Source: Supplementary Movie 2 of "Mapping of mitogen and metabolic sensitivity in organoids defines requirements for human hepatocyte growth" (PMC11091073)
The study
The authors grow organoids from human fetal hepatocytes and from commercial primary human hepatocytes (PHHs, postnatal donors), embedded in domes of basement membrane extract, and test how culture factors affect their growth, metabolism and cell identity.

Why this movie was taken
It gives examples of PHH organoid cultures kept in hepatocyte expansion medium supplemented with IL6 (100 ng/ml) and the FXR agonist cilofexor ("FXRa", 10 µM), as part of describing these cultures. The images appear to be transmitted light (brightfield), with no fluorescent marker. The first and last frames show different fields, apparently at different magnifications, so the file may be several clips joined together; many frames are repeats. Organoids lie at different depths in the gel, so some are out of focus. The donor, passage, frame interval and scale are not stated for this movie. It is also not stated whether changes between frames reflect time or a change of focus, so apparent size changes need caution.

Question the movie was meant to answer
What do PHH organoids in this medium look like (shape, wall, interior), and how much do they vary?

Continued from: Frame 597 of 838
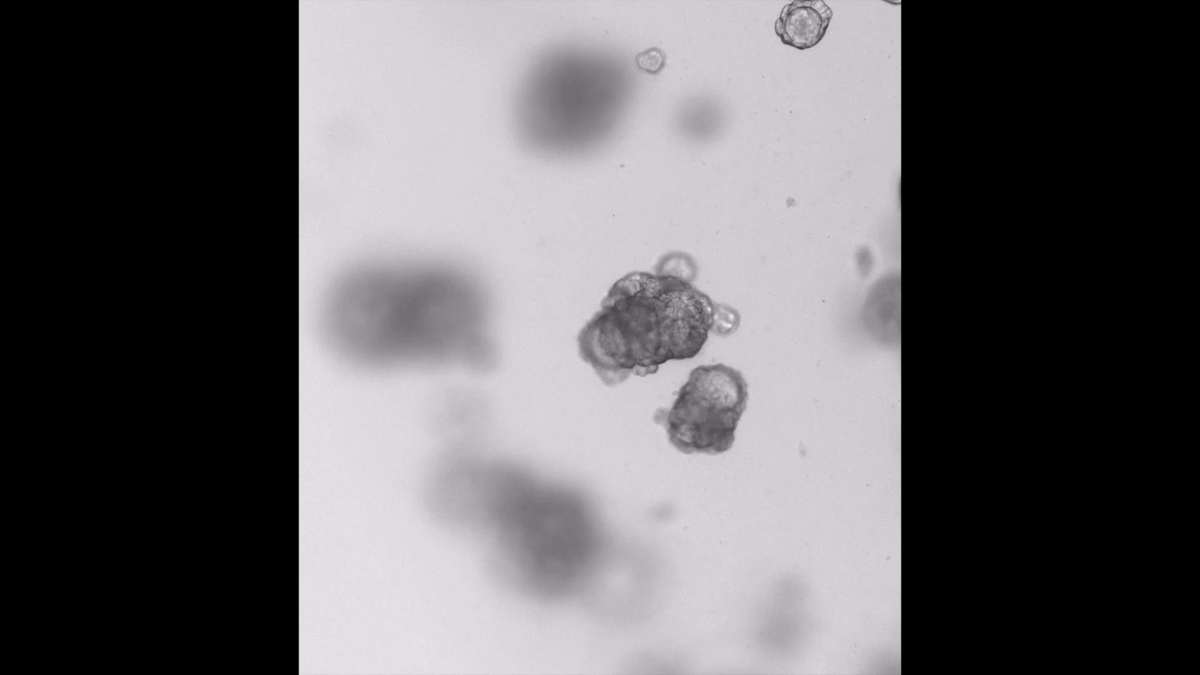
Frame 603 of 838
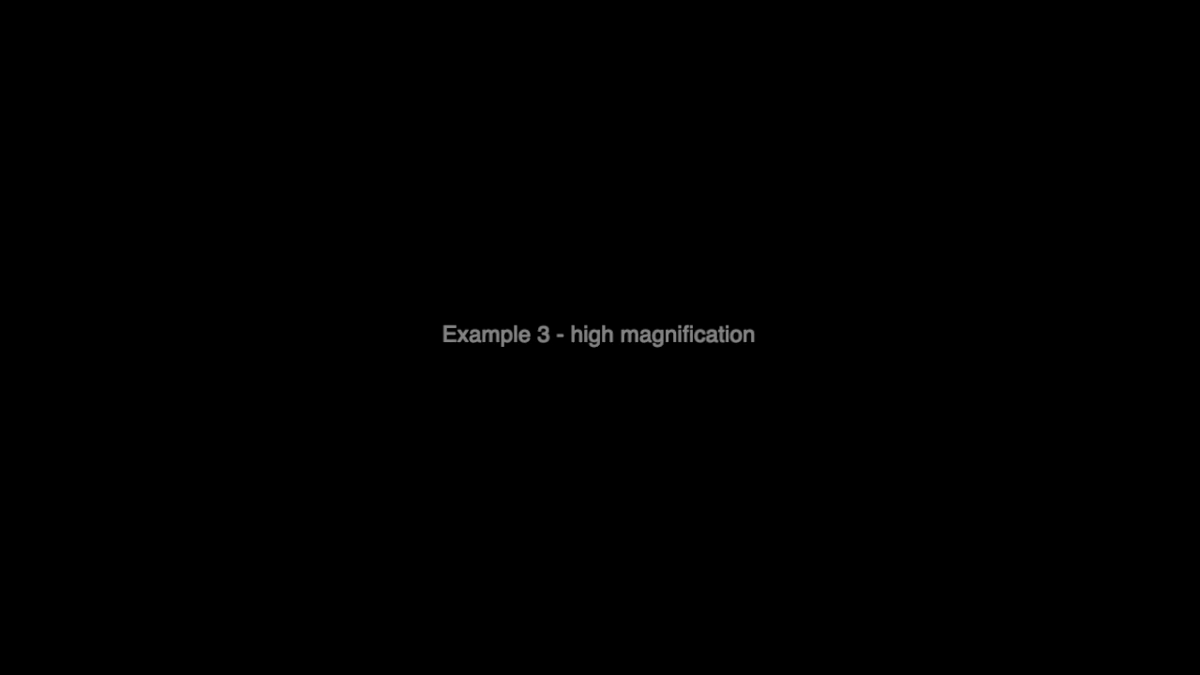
The culture shows no biological change here: the second example has ended and a title card announces a third at high magnification. Organoids that look larger after this point will therefore not have grown or swollen.

The second example repeated the mix of cavity-like spheres, lobed bodies and small clumps, so varied architecture is probably a recurrent feature of this passage 3 hepatocyte line in this medium; whether other donors share it is untested. Its own lumen test stayed incomplete, because the ring-like organoid was never followed to a closing far side, but two smaller spheres in the first example did close.

Closer views could ask what the cells themselves are doing. A wall one cell thick around a clear space would favour a polarised epithelium, whereas cells stacked several deep would favour a compact aggregate. Large polygonal cells with round, sometimes paired nuclei would fit hepatocytes, and fine bright lines between neighbours could mark bile canaliculi, although proving either would need markers.

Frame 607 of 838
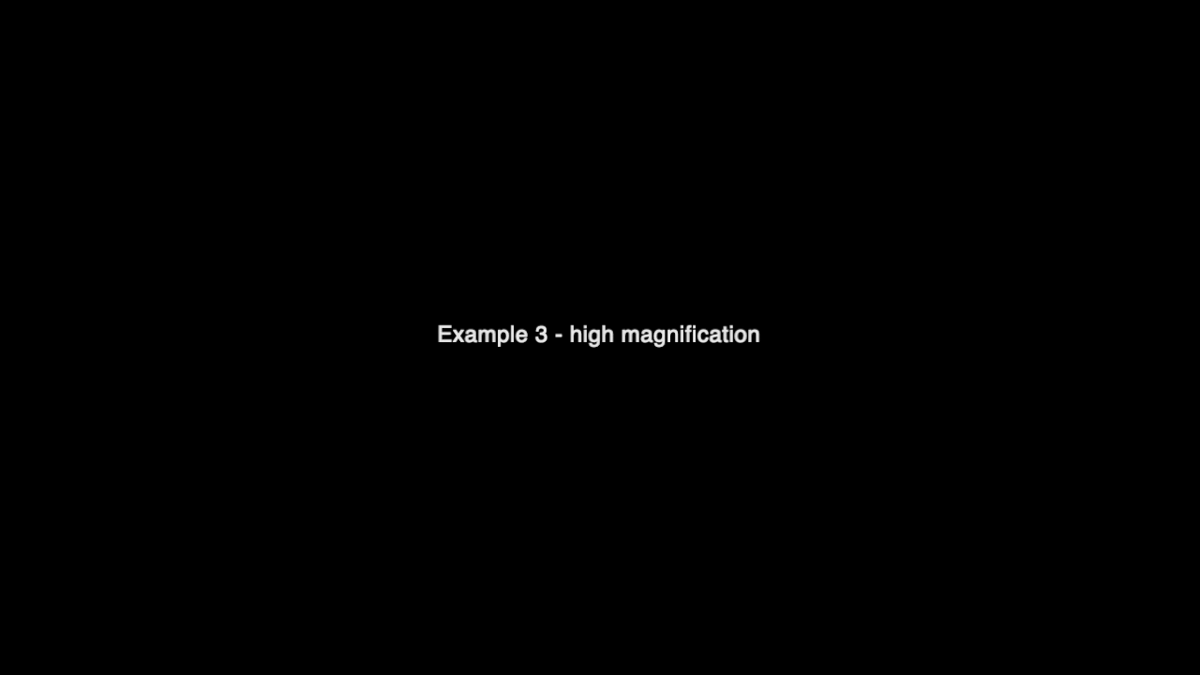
The culture shows nothing over this interval: the title card for the third example is still up and no organoids are in view, so there is no growth, movement or change of shape to interpret.

One question left by the first two examples suits a closer view: why some organoid surfaces are smooth and others bumpy. In epithelia generally, a cell's outline reflects a balance between adhesion to its neighbours, tension in its actin cortex and any pressure from a lumen. If fluid pressure shapes the smooth spheres, their wall cells should look thin and flattened around a clear space. If the bumpy organoids are under little stretch, their cells should be plump, with rounded outer faces and clefts between them. Rounded cells that are loosening or dying could also make a surface bumpy, so intact borders and continuous contacts would matter in telling these apart.

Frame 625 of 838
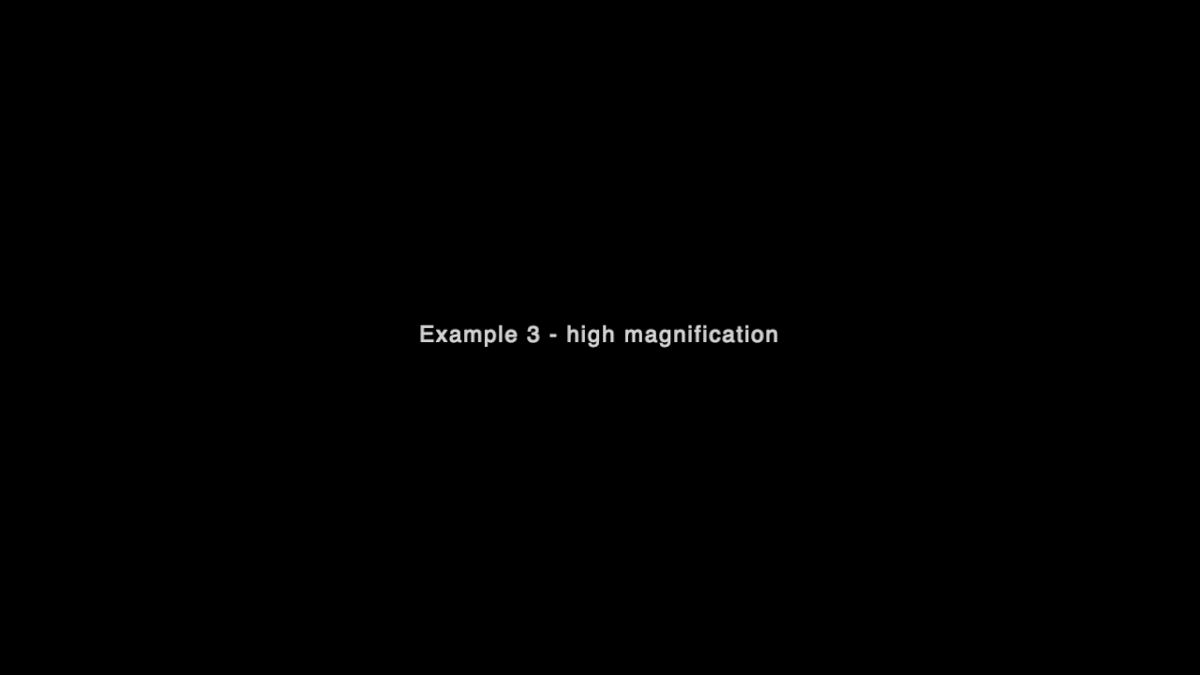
The culture again shows nothing: the title card for the third example is still up and starting to fade, with no organoids in view, so no growth, movement or change of shape can be read from this interval.

One link between the medium and organoid form is still untested. In primary human hepatocytes an FXR agonist switches on the bile salt export pump (PMC4157742), and exported bile salts draw water after them. Cilofexor could therefore help inflate cavities where cells have sealed a shared apical space, while cells that keep separate canaliculi would stay compact. That is a guess, and one comparison weakens it: in the same study's live-imaging movie, an organoid grown with IL6 alone also appears to surround a round central space, while the one shown with the agonist is a grape-like cluster without an obvious cavity. The agonist is therefore probably not required to open a lumen. A closer view can show whether cavities are present, not what filled them.

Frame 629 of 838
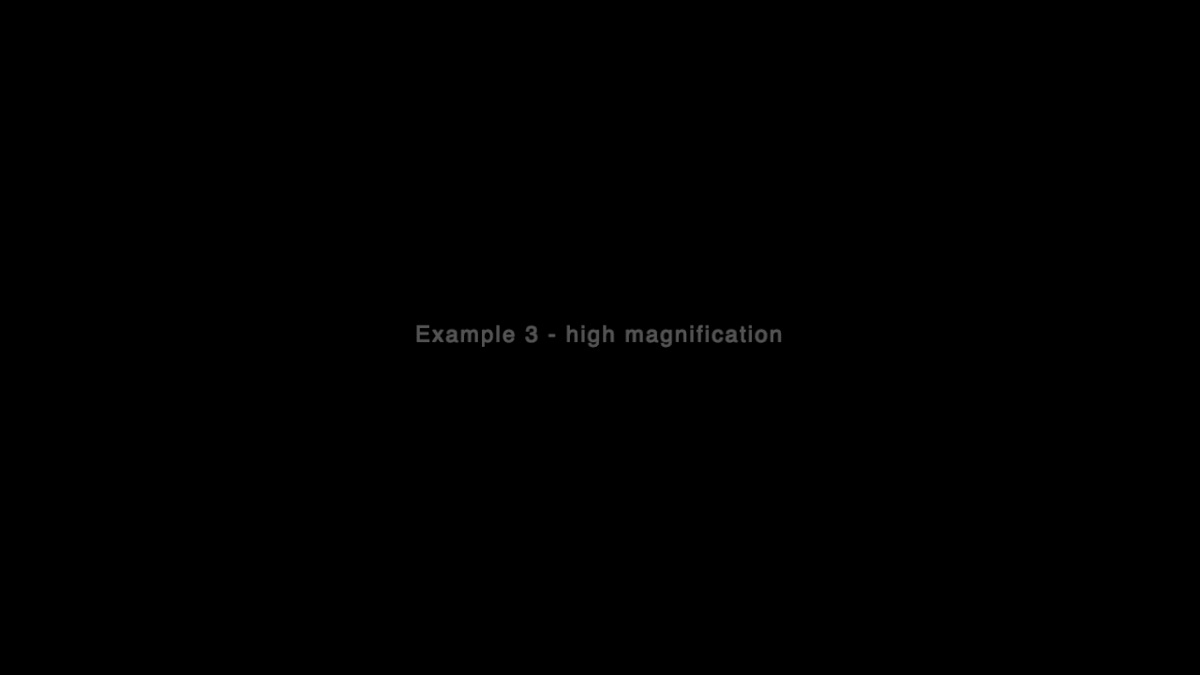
The culture shows nothing over this interval: the title card for the third example has nearly faded and no organoids are in view, so no growth, swelling or change of shape can be read from it.

The coming closer view could add one thing the first two examples could not resolve, the contents of the cells. Hepatocytes often hold lipid droplets, which look like small, sharply refractile beads in unlabelled transmitted light, and in mouse liver FXR activation lowers fat synthesis. Few droplets would be compatible with that action of cilofexor but could not show it without an untreated culture. Granular cytoplasm would fit cells rich in mitochondria, though stressed or dying cells can also look granular.

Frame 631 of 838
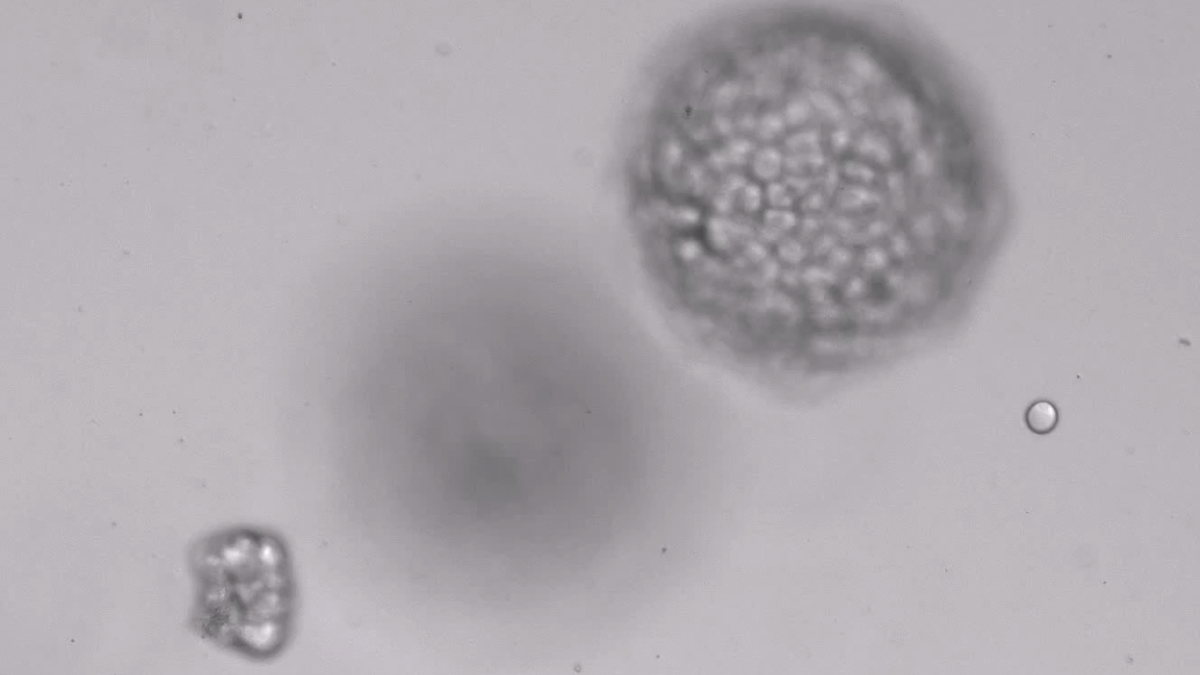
The third example opens on a new field, where human hepatocytes have built one large sphere with a closely packed, cobbled surface. At this plane its central cap is sharp while its margin blurs, as expected of cells covering a curved surface. The cells look plump, rounded to polygonal and uneven in size, with dark grooves between them. That favours cells that adhere but keep rounded outer faces over a sheet thinned by fluid pressure, though a cavity beneath could still exist. Unequal cell sizes could reflect division, mixed ploidy (common in adult hepatocytes) or cells cut at different heights. A deeper cleft on one flank may mark a fold or a weakly joined patch.

A small cluster nearby has only a few bright, rounded cells, so size again varies widely between neighbours. The smooth, isolated sphere is about cell-sized but featureless, so it may be a lone rounded cell or a droplet. Nuclei, canaliculi and lipid droplets cannot be identified with confidence here.

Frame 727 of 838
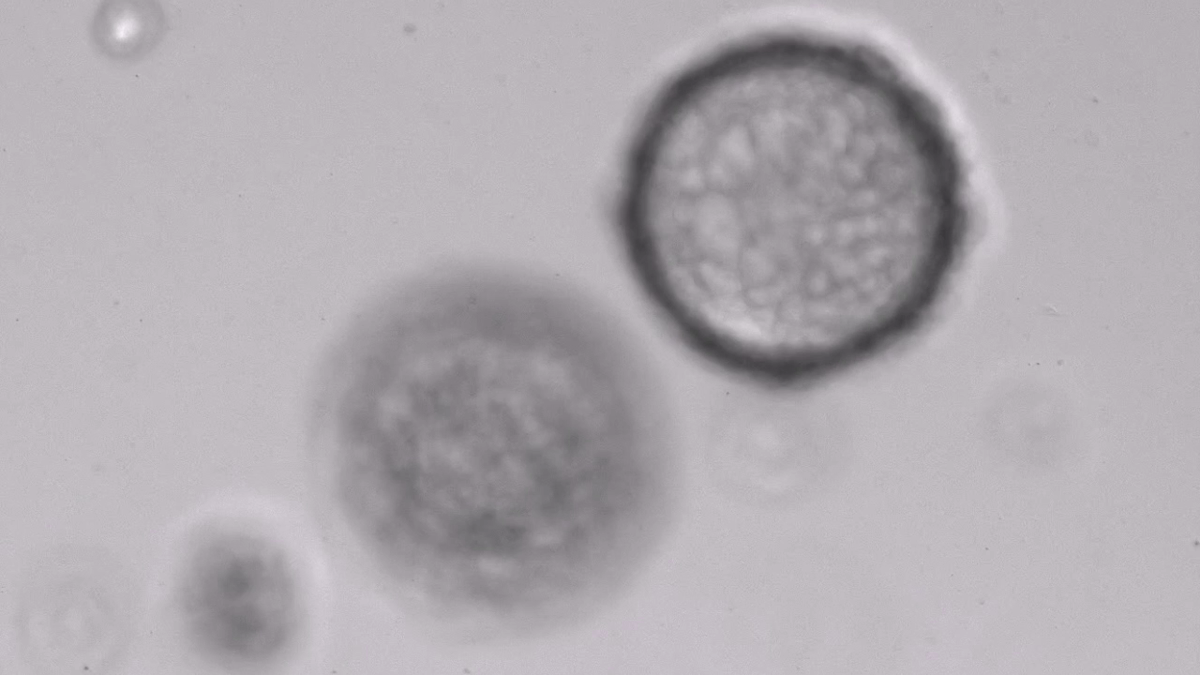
The large organoid is almost certainly a hollow cyst, and the steady pass of focus through it now nearly completes the lumen test set earlier. Its cap resolves into a pavement of polygonal cells, which gives way to a continuous wall about one cell thick around an interior with no sharply focused cells. Deeper still, a faint cobbled pattern appears, probably the far wall, though it never becomes as crisp as the cap.

The cap cells are domed at their outer faces and meet along straight borders just beneath, as in a cohesive epithelial sheet. Many show a single round nucleus with a small central spot, probably a nucleolus, and fine bright lines run between some neighbours; round nuclei in polygonal cells fit hepatocytes but do not prove identity, and the lines could be junctions, canaliculi or simple refraction.

At mid-depth the wall is smooth inside and scalloped outside. Lumen pressure or a taut apical actin belt could smooth the inner face while the outer faces bulge into a yielding gel. Some bulges protrude further, perhaps cells crowded or loosening from the sheet, and a dark patch lies against the inside of one flank.

The small cluster nearby resolves into plump cells around a smooth, oval core, perhaps a tiny cavity. The neighbouring large organoid begins to show a cobbled texture, so it probably lies deeper.

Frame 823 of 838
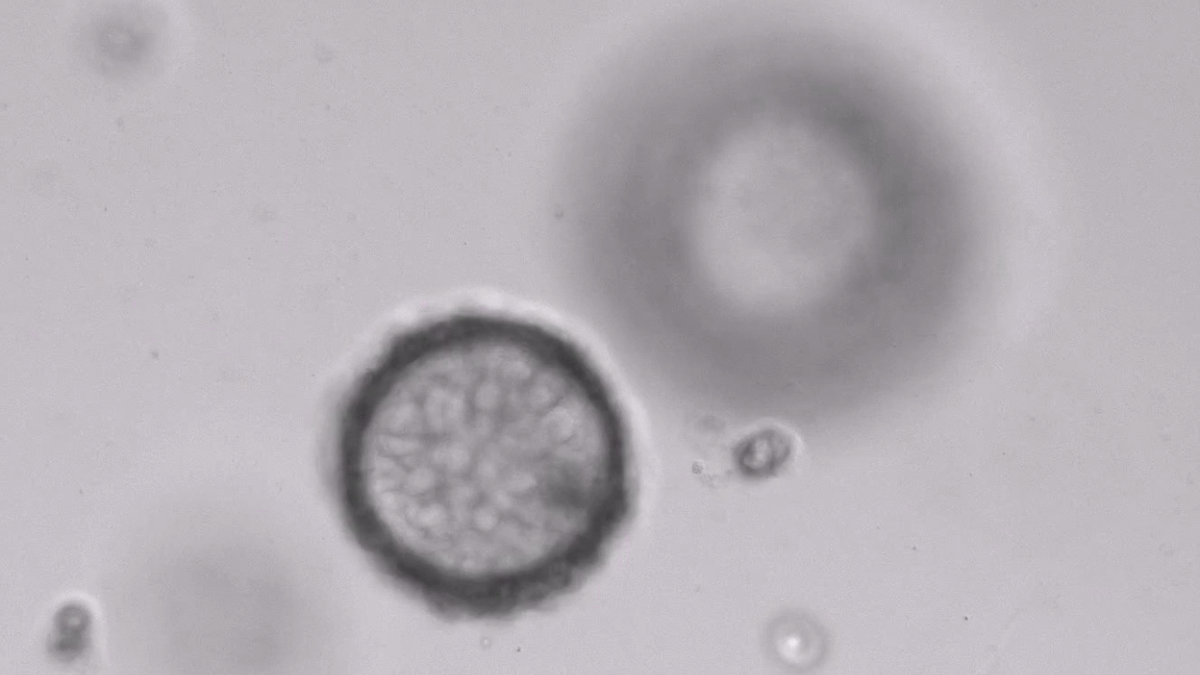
The second large organoid is built on the same plan as its neighbour, so hepatocytes in this field have made at least two probable hollow cysts. Focus passes through it from a cap of tightly fitted polygonal cells, many with one round nucleus, to a wall about one cell thick around an unfocused interior, to a faint cobbled pattern that is probably the far wall. The organoid itself shows no growth.

At mid-depth its wall is only about one-fifteenth of the cyst's diameter, and its cells meet along short radial borders, with a smooth inner contour and separately bulging outer faces. Sharing this asymmetry with the first cyst suggests a coordinated epithelium, probably with a tensioned inner surface, although apical identity is untested.

A dark patch on one flank covers a handful of adjoining wall cells whose borders stay intact, and just beneath them a dark, granular body sharpens against the inner side of the wall. Shed or dead cells lodged in the cavity could shade the cells above, or the cells themselves may hold pigment or bile.

Small bodies nearby sharpen into pairs or tiny clumps of apparent cells, so neighbours again differ greatly in outcome, whether through arrest, late division, death or small fragments left by passaging.

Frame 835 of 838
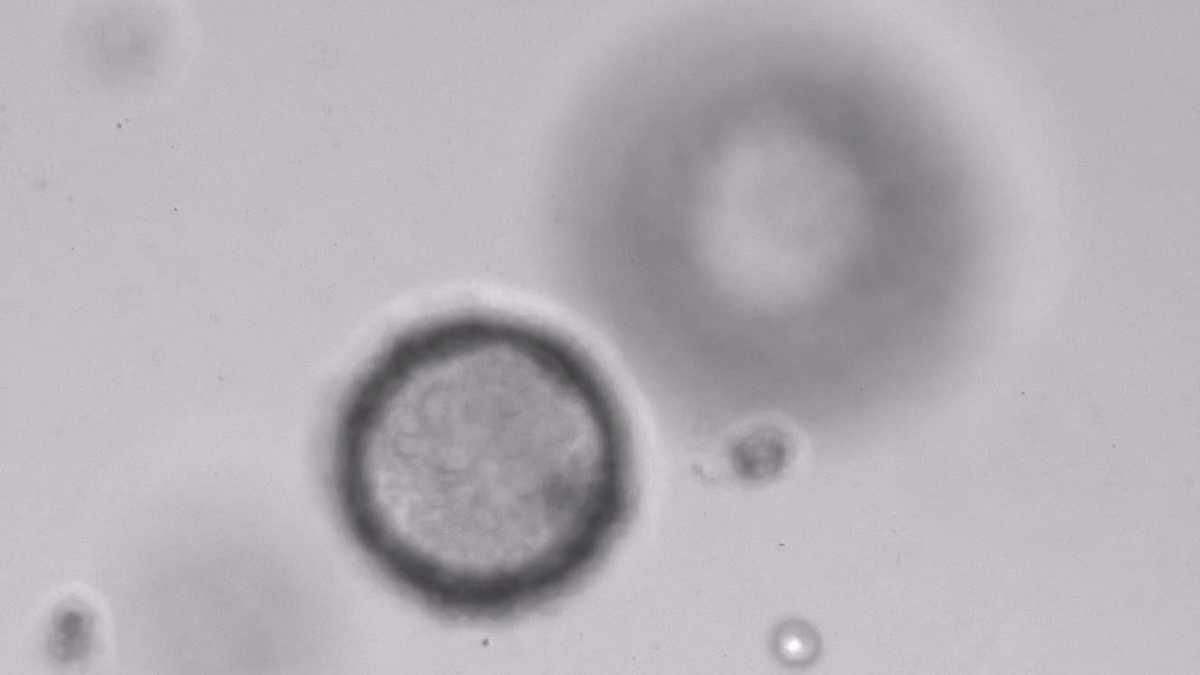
The second cyst does not grow or change shape here; focus passes through its far wall and so completes the lumen test. The pale, plump cells with darker borders stay visible for a few steps, then fade into a faint texture. They show about as far beyond mid-depth as the cap lay before it, which is where the opposite wall of a round cyst should be, so a sheet of transparent hepatocytes probably closes the far side. With the cap and one-cell wall seen earlier, a closed epithelial shell is the best reading, though what fills it remains unknown.

The dark patch stays on the same flank, softer but visible as the cell pattern fades. That slightly favours dense or light-absorbing material, such as trapped debris, pigment or bile, over a simple thickening of clear cells, but its blur prevents a firm choice.

Across the examples, hepatocytes in this medium form probable cysts, lobed bodies and small clumps. This movie has no control medium. In the study's other movie an organoid given IL6 alone also appears to enclose a cavity, but so few organoids cannot credit any form to IL6 or cilofexor.

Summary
Human hepatocytes, which rarely divide in healthy adult liver, built multicellular structures here; the opening title names one line at passage 3. From other work, matrix engages their integrins, IL6 signals through STAT3, and cilofexor activates FXR; the movie tests none of these links. It joins three focus sweeps, so it shows anatomy in depth and no identifiable growth, division or death.

In example 1 (107–335), smooth-edged and bumpy spheres, a compound organoid with at least four lobes, and grape-like clusters share one gel. Two of the smaller spheres pass from a cell pavement, through a thin rim, to a second pavement, as closed hollow shells should (107–203, 203–299). Example 2 (369–597) repeats the mix, with lobed masses, one holding at least three rounded compartments, beside apparent cell doublets. In example 3, at high magnification (631–835), two large organoids each pass from a pavement of polygonal, singly nucleated cells, through a wall about one cell thick, to a faint far-side cell pattern. They are most likely closed epithelial cysts. Fluid secretion probably keeps them open, but their contents and the cells' polarity were not tested.

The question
The movie answers this partly. Shape is clear: this culture holds round spheres, multi-lobed bodies, grape-like clusters and tiny clumps, often as neighbours (107, 299, 369, 561). Sizes vary widely, without a scale. Walls are clear in two large organoids: polygonal cells form a sheet about one cell thick, smooth inside and scalloped outside (631–727, 727–823). Their interiors are probably hollow, since no cells come sharply into focus there and a far wall follows at about the depth expected (by 835). The dense masses contain rounded compartments that may be separate cavities (561–597). Three selected fields of one line cannot give the proportion of each form, variation between donors, or the effect of IL6 or cilofexor. In the study's other movie, an organoid given IL6 alone also appears to surround a cavity, so the agonist is probably not needed for one.

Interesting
First, both large cysts have smooth inner and bulging outer faces (by 727 and 823). A tensioned apical actin belt or lumen pressure could cause this. I am confident of the shape, not the cause. Staining for F-actin, ZO-1 and the canalicular transporters BSEP and MRP2, then puncturing the cyst or inhibiting myosin, would separate these ideas.

Second, single bodies combine compartments and forms: one mass holds a pale chamber and at least two smaller ones (561), and another is grape-like at one depth and broadly lobed at another (561, 597). This could reflect fusion, budding or several lumens opening. I am moderately sure, but overlap can mislead: in example 1 a grape-like cluster and a bumpy body that line up are probably two organoids at different depths (203–335). Mixing differently labelled founder cells and filming them in 3D would test fusion.

Third, a dark patch lies against one flank of each large cyst. In the second it spans several intact wall cells and a granular body just inside them (by 823), and it persists to 835. It may be shed or dead cells, pigment or bile; confidence in any one is low. Viability dyes, a fluorescent bile acid and spectral imaging could distinguish them.

